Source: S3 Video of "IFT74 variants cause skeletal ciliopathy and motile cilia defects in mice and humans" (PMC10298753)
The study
The authors study variants in IFT74, a subunit of the intraflagellar transport machinery that carries proteins such as tubulin into cilia, in human patients and in mice, and ask how they affect motile and non-motile cilia.

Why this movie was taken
Individual 1.II.2, a boy homozygous for a deletion of IFT74 exon 2, has recurrent respiratory infections, so nasal brush biopsies were taken and filmed live. This movie shows his respiratory epithelium after the explant was grown in culture for 6 weeks; companion videos show his and his sister's (1.II.1) tissue immediately after collection, and a control person's. Culture helps separate a primary cilia effect from one secondary to infection. Single panel of transmitted light with no fluorescent marker mentioned. A printed scale bar reads 200.00 µm; a printed "Length : 7.86 um" is not explained in the text available. Frame interval and duration are not given; many of the file's 1064 frames are repeats.

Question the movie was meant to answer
Are motile cilia present at the surface of this epithelium after culture, and do they move, and if so how?

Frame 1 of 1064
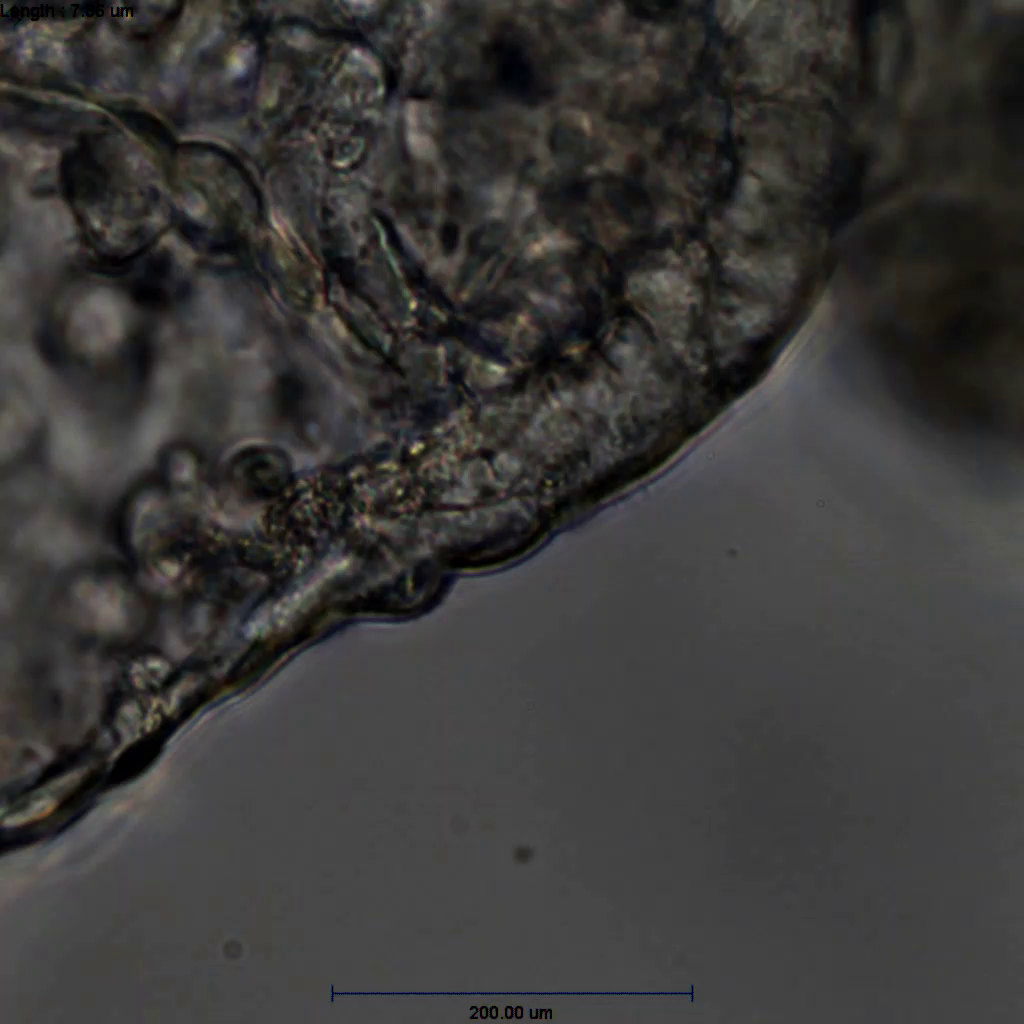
This nasal explant is a fold of airway epithelium whose apical cell surfaces should face the fluid outside, as in nasal spheroids cultured by others (PMC5364668). In healthy airway, multiciliated cells each carry roughly 200 or more motile cilia, about 6-7 µm long, and dynein motors bend them in coordinated strokes that sweep mucus away. Each cilium is built at its tip from tubulin delivered by intraflagellar transport. IFT74 and its partner IFT81 carry that tubulin. Exon 2 holds IFT74's start codon and first 40 amino acids, and in another family its loss left airway cilia sparse and short (PMC10586200). Six weeks of culture lets cells renew their surface away from the infected nose, so a defect that persists here is more likely intrinsic.

At the start the epithelium holds together as a continuous sheet, with a granular cluster and rounded bodies deeper in and one or two cells bulging from its margin. Most of that margin is smooth and bare. The exception is one small patch between the bulging cells and the rounded end, where a handful of fine, short projections stand out from the surface. They are probably a tuft of stunted cilia, and whether they move is the test for later frames.

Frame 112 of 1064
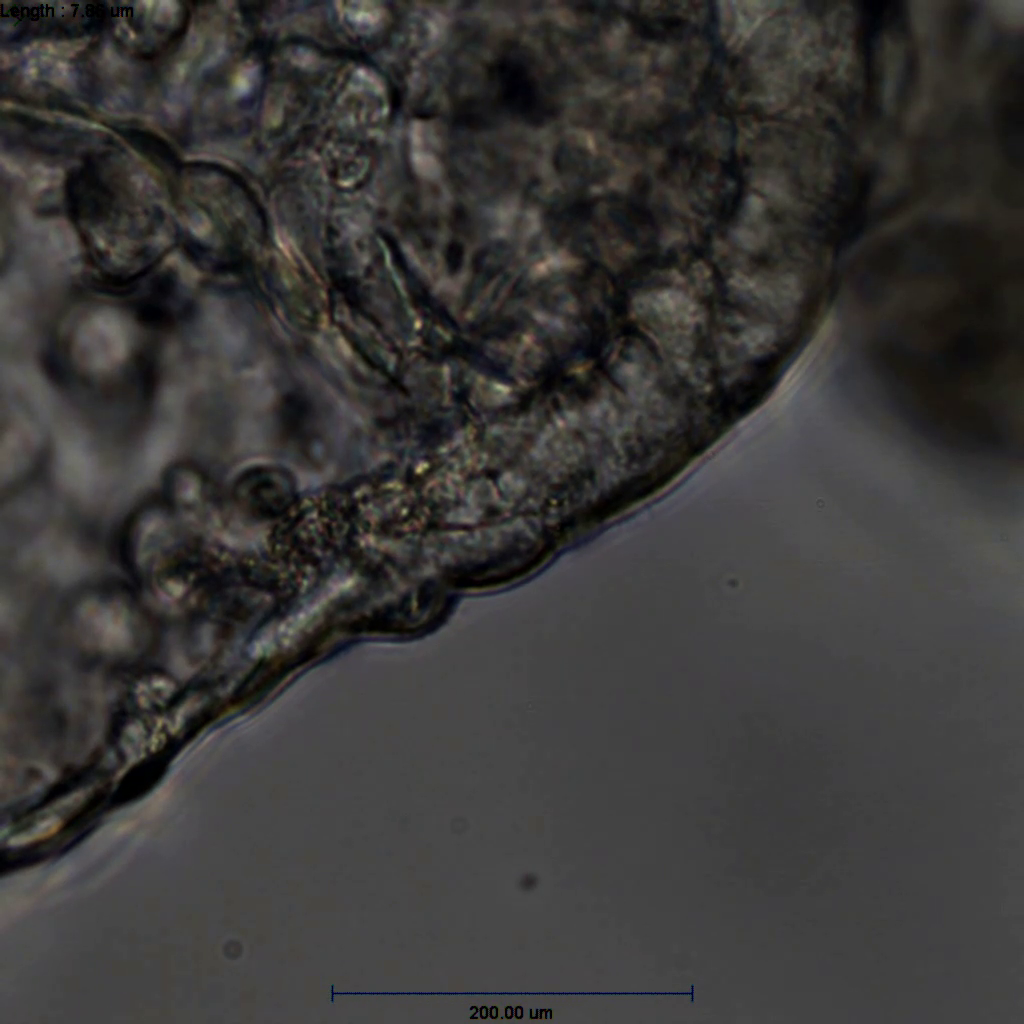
The tuft of short projections on the epithelial margin moves, so at least a few motile cilia are probably present. The gap between two projections narrows and shifts toward the bulging cells near frame 41, reopens, and does so again near frame 101, a displacement of about 2 µm on the printed scale. The patch spans only about 23 µm of margin. The smooth edge on either side does not flicker, so drift or focus cannot explain it. In the control person's film, by contrast, a long fringe flickers over a large part of the cell surface.

The rest of the tissue is passive: surface cells, bulging cells and granular cluster drift together by about 10 µm and keep their shapes, and the streaks beside the dark, flattened margin simply ride along.

Two particles in the fluid travel about 14-16 µm, clearly farther than the tissue. The smaller one, nearly 60 µm from the edge, slips about 6 µm relative to the cells, partly along the margin. A weak current explains this as well as ciliary flow would, since so small a tuft is unlikely to drive it.

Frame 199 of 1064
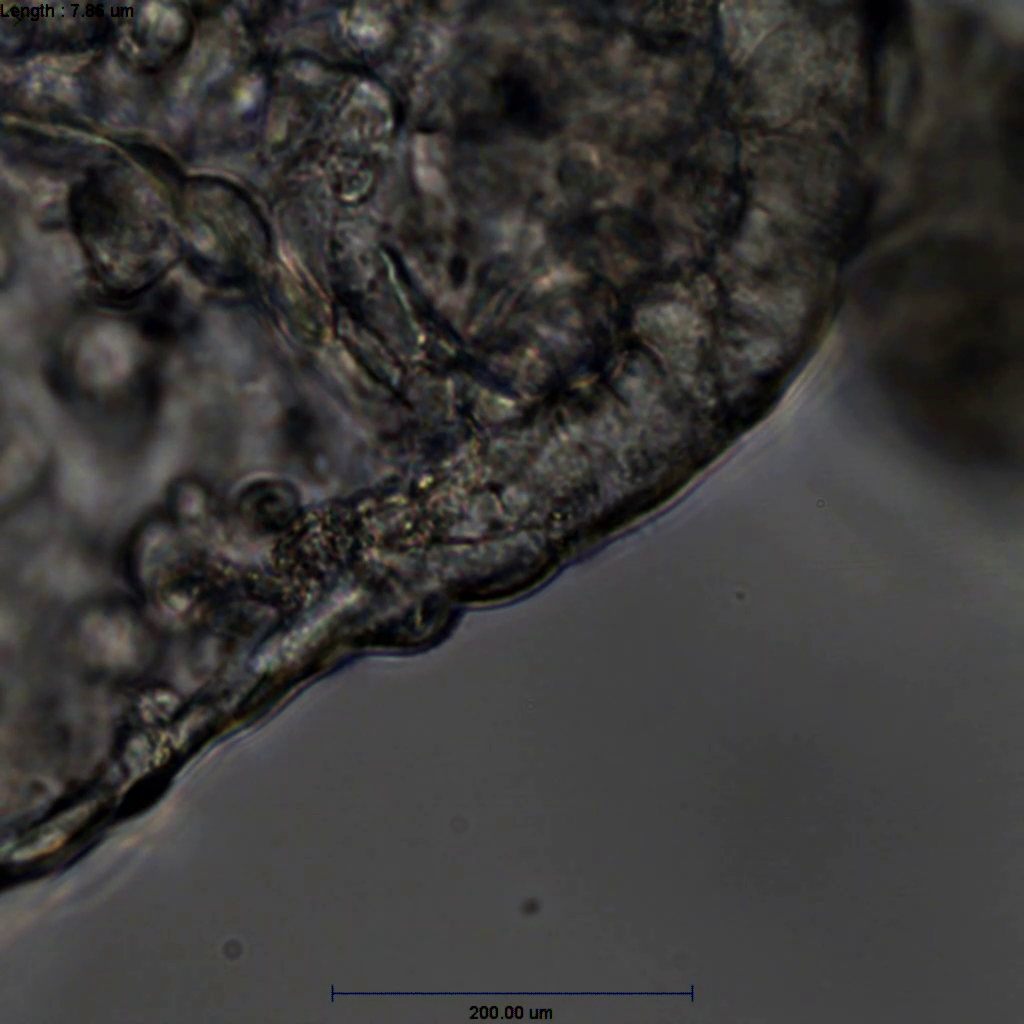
The short tuft on the margin keeps moving, with another swing near frame 157, roughly 60 frames after the last. Recurrence at a similar interval looks more like dynein-driven bending than random jostling. The rest of the edge stays still while surface cells, bulging cells and the granular cluster drift together by about 9 µm on the printed scale without changing shape.

On that scale the projections stand about 4-6 µm from the surface, somewhat shorter than normal 6-7 µm cilia, and they occupy only this patch. A dense, full-length coat should be detectable where the margin is in focus, so its absence elsewhere makes missing or very sparse cilia more likely than a full coat that is simply immotile. The streaks beside the flattened margin keep their arrangement as they travel.

In the fluid, the smaller particle moves with the tissue, while the larger one goes about 16 µm, mostly away from the surface. That is probably bulk flow or settling rather than ciliary transport.

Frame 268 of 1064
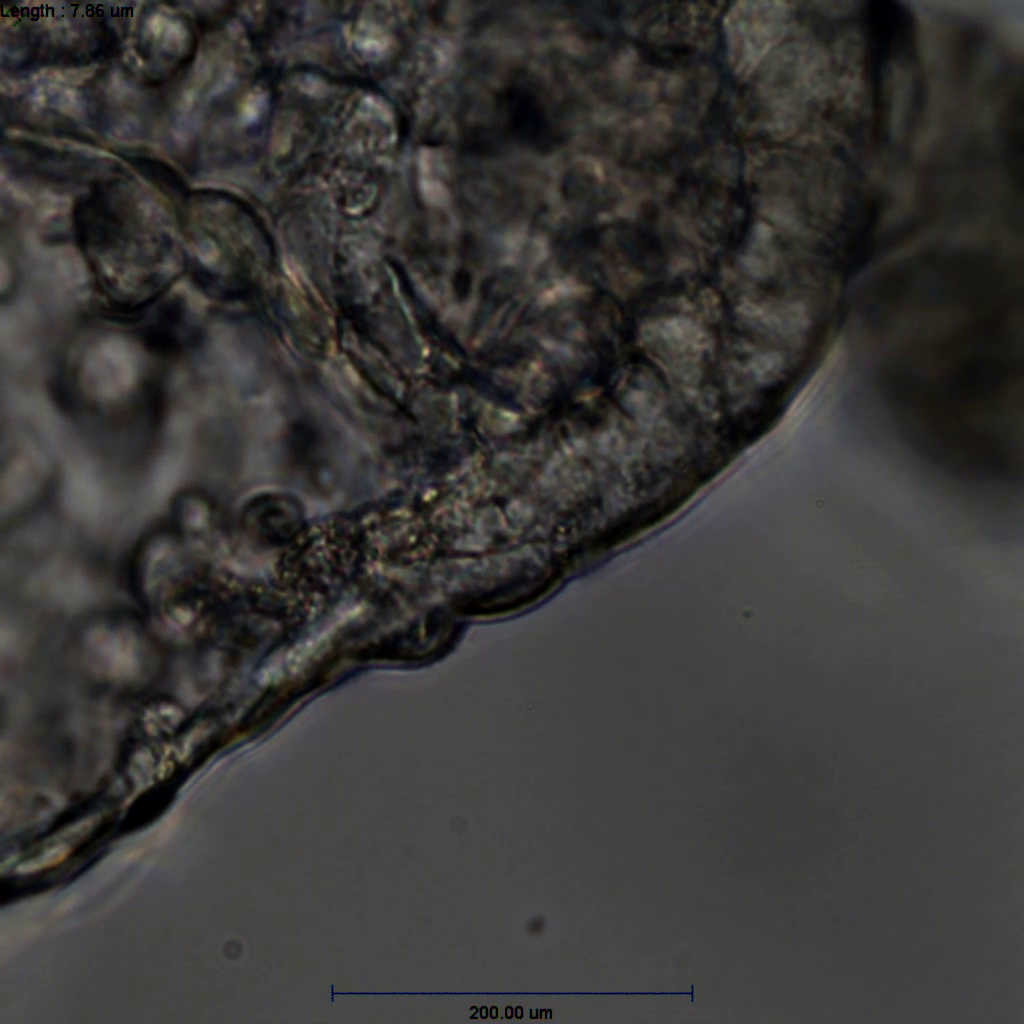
The tuft of projections continues its slow swinging, shifting near frame 213 and again near 267 by about 1.5 µm on the printed scale. The apical border on either side stays smooth and still. Surface cells, bulging cells and the granular cluster move together by about 7 µm without contracting or rearranging, and the streaks beside the flattened margin follow without bending.

Both fluid particles travel about 10-11 µm in almost the same direction as the explant, both outpacing it now. Neither is strongly diverted along the epithelium, so slow bulk flow, perhaps also carrying the explant, explains this better than propulsion by one small tuft.

By the printed bar, some rounded bodies are about 50 µm across, large for single airway cells, so they may be cysts or clusters, or the bar may overstate size. In the latter case the projections are shorter than they measure, perhaps only a small fraction of a normal cilium's length, which would fit assembly that stalls early.

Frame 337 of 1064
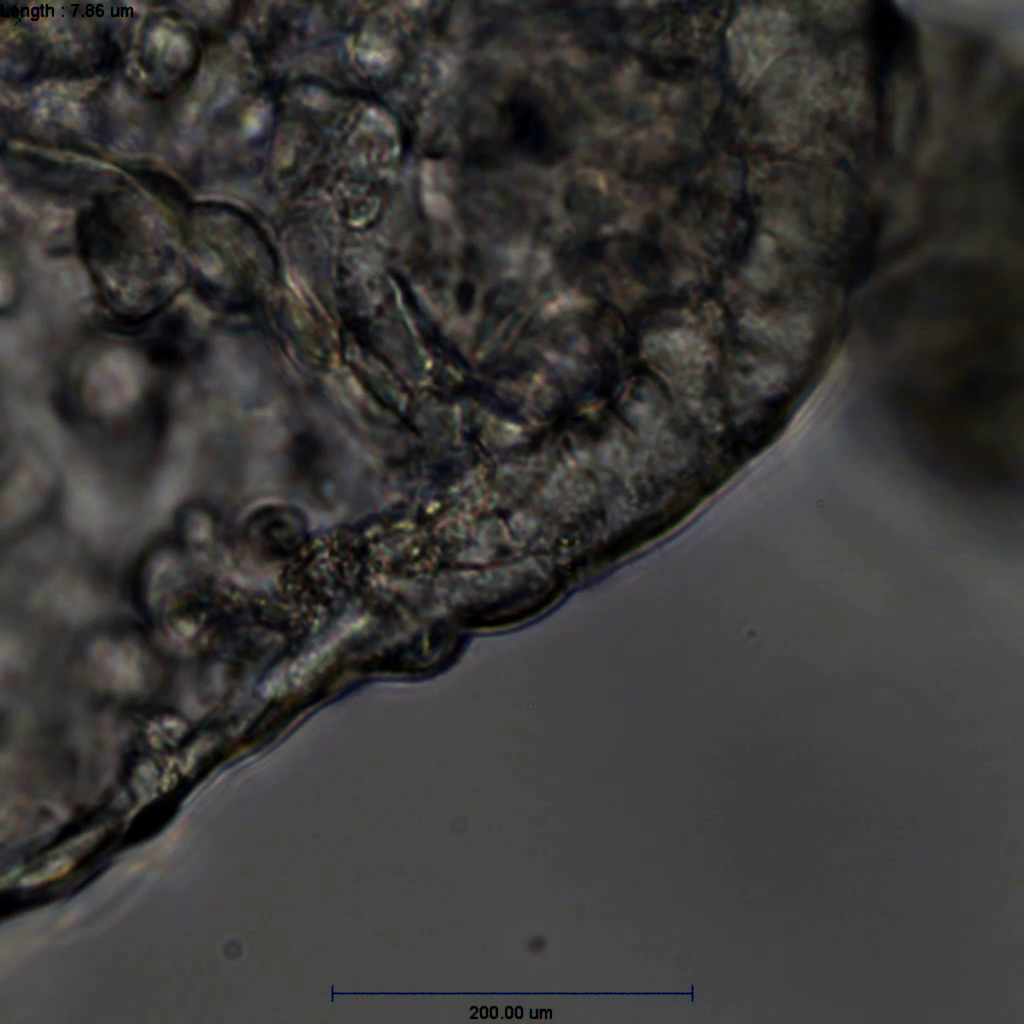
The marginal tuft still moves: after staying open for most of this interval, the gap between its projections shifts again near frame 331, about 60 frames after the previous shift. The movement is small, only about 1 µm on the printed scale here, and stays within the same few projections.

In healthy airway, neighbouring cilia beat in waves that travel across many cells. No wave spreads from this tuft, and the adjoining edge is still, so whatever force these cilia generate is local. Surface cells, the bulging cells and the granular cluster drift together by roughly 7 µm and keep their shapes, and the streaks beside the flattened part ride along unbent.

Both fluid particles move about 10 µm, nearly parallel to the tissue's drift, so passive flow or settling remains more likely than ciliary transport. The faint spots that never move are probably dust in the optics and say nothing about flow.

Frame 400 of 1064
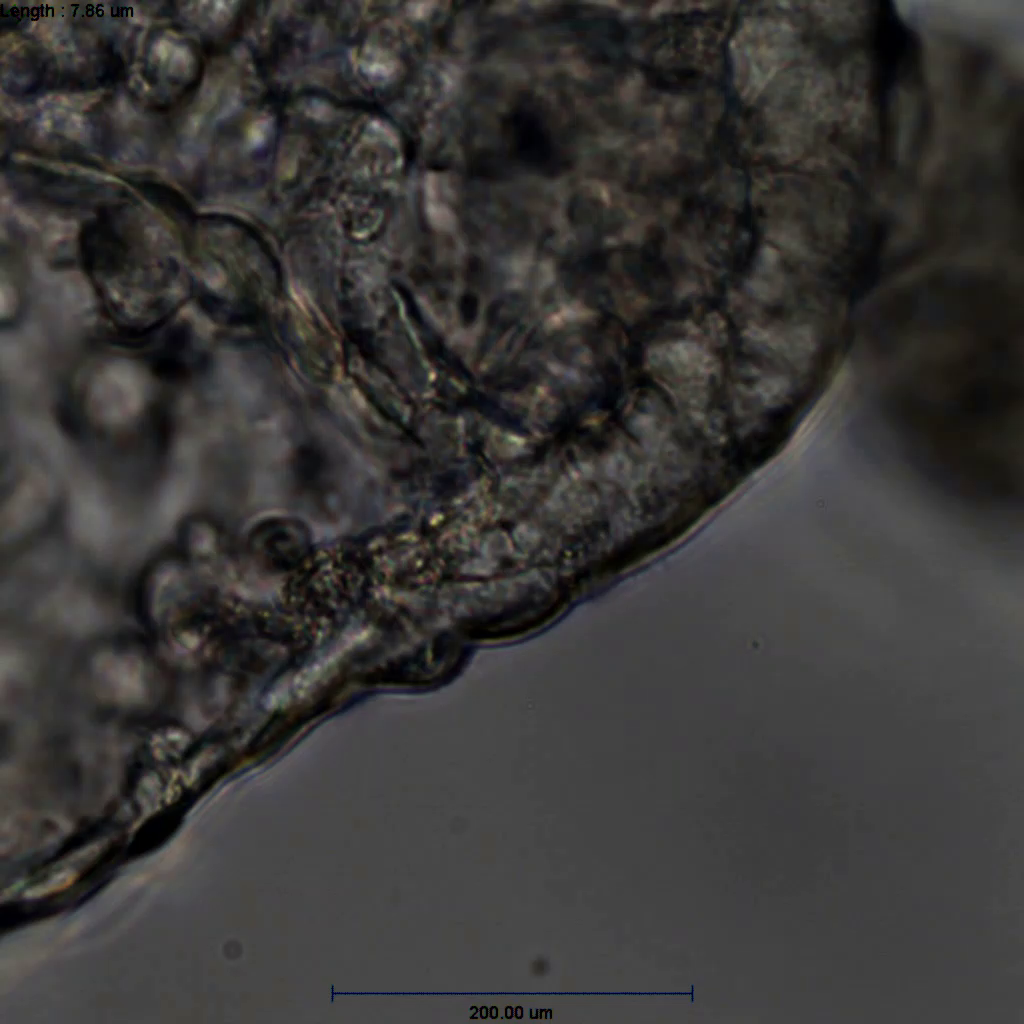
The tuft swings twice in this interval, near frames 365 and 393, closer together than before, so its rhythm is irregular. Healthy airway cilia beat steadily for long periods. An uneven, small-amplitude stroke fits short or badly built axonemes, although the movie shows only the movement and not the axoneme's structure. The rest of the margin stays still.

Surface cells, bulging cells and the granular cluster drift together by about 7 µm on the printed scale without changing shape, and the streaks beside the flattened margin simply ride along.

The smaller particle again roughly keeps pace with the tissue, while the larger one, farther out, travels about 12 µm in nearly the same direction. A vigorous ciliary coat would be expected to drive flow along the surface, fastest close to it. Here the nearer particle lags, as if most of the tissue were a passive boundary in slow bulk flow. With only two particles, differences in size, depth or settling could also explain this.

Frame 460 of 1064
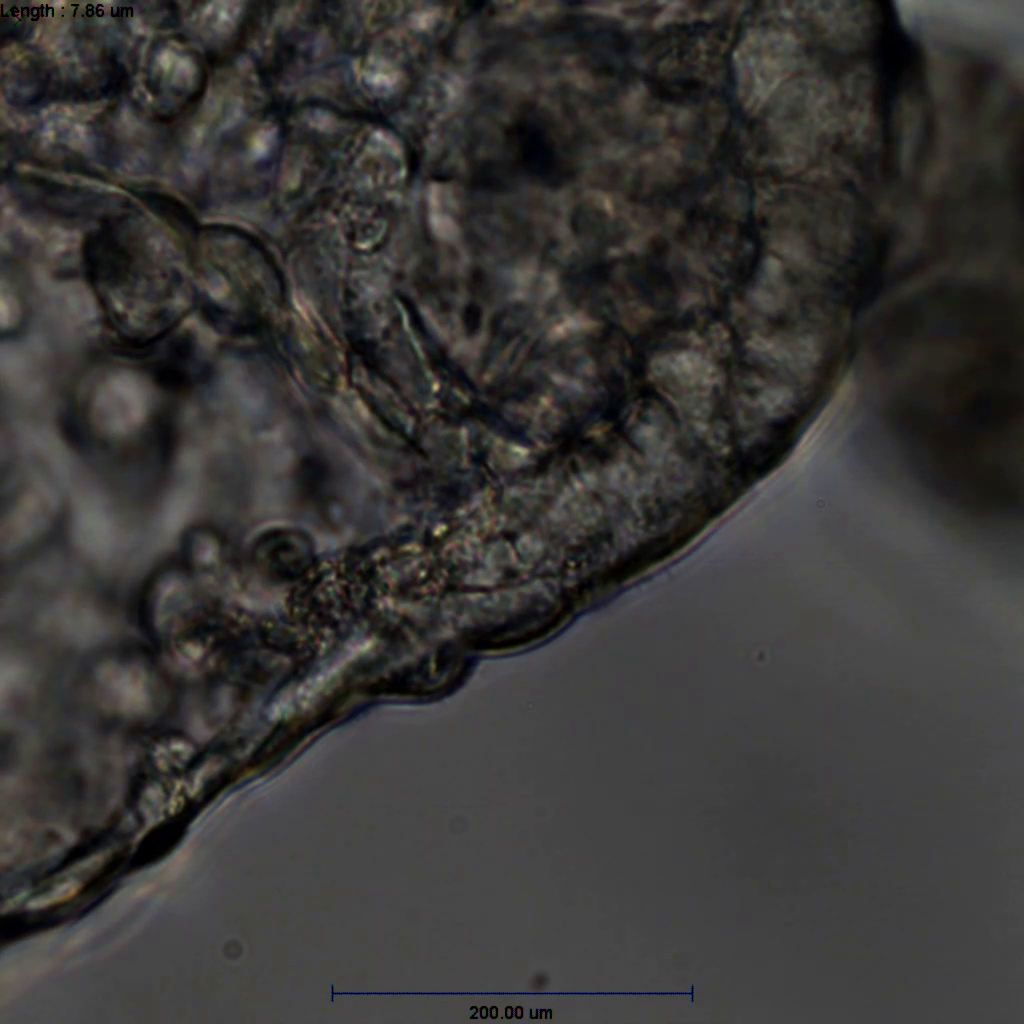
The tuft keeps moving, with a broad swing near frame 453 that displaces the gap between its projections by about 2 µm on the printed scale before it recovers. This motion goes back and forth, whereas surface cells, bulging cells and the granular cluster shift steadily one way, by about 7 µm. The two movements therefore have different causes: bending within the tuft, and passive transport of the whole sample. The rest of the apical edge and the streaks beside its flattened part move only with the drift.

The smaller particle near the surface moves about as far as the tissue. The larger, more distant one travels about 9 µm, a smaller lead than before, so drift with a weak residual current explains most of the motion.

In other airway preparations, loose ciliated fragments often rotate or jiggle under their own beating. This explant shows neither, as expected if only a few short cilia push on a large tissue, though it may also be anchored.

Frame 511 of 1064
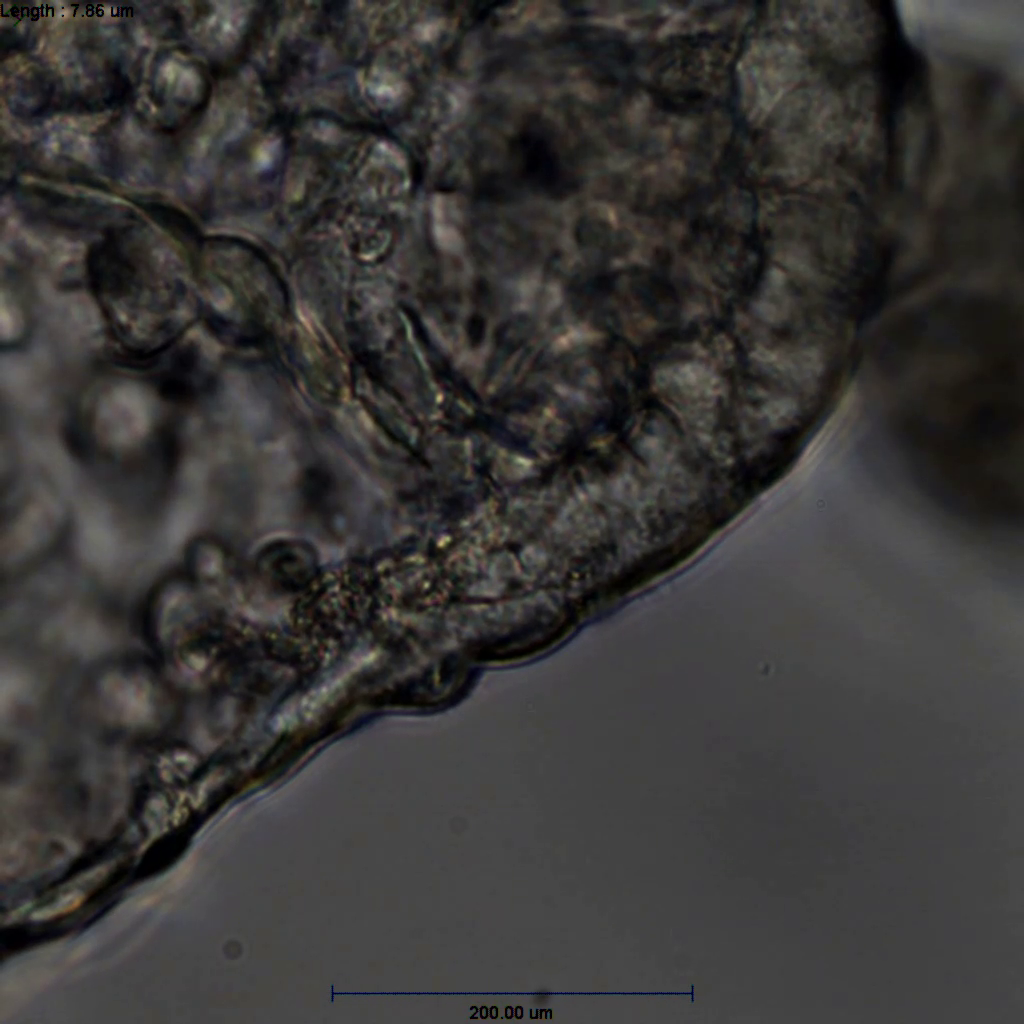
The tuft's projections keep changing position, but less than before: the gap between them widens, narrows and regains its shape without one large swing. The bare margin beside them stays still. Surface cells, bulging cells and the granular cluster shift together by about 6 µm on the printed scale, and the streaks beside the flattened margin keep their spacing. Both fluid particles move about 7 µm in nearly the same direction, barely more than the tissue, so shared drift accounts for most of their motion.

Cell health is a possible explanation for the still, bare regions. Dynein needs ATP, so dying or energy-depleted cells would stop beating. The repeated movement of the tuft argues that the cells beneath it are alive and still supply ATP, if that movement is dynein-driven. Elsewhere, loss of ATP alone should leave immotile cilia standing, yet no fringe is visible. Missing or very short cilia therefore fit those regions better than energy failure.

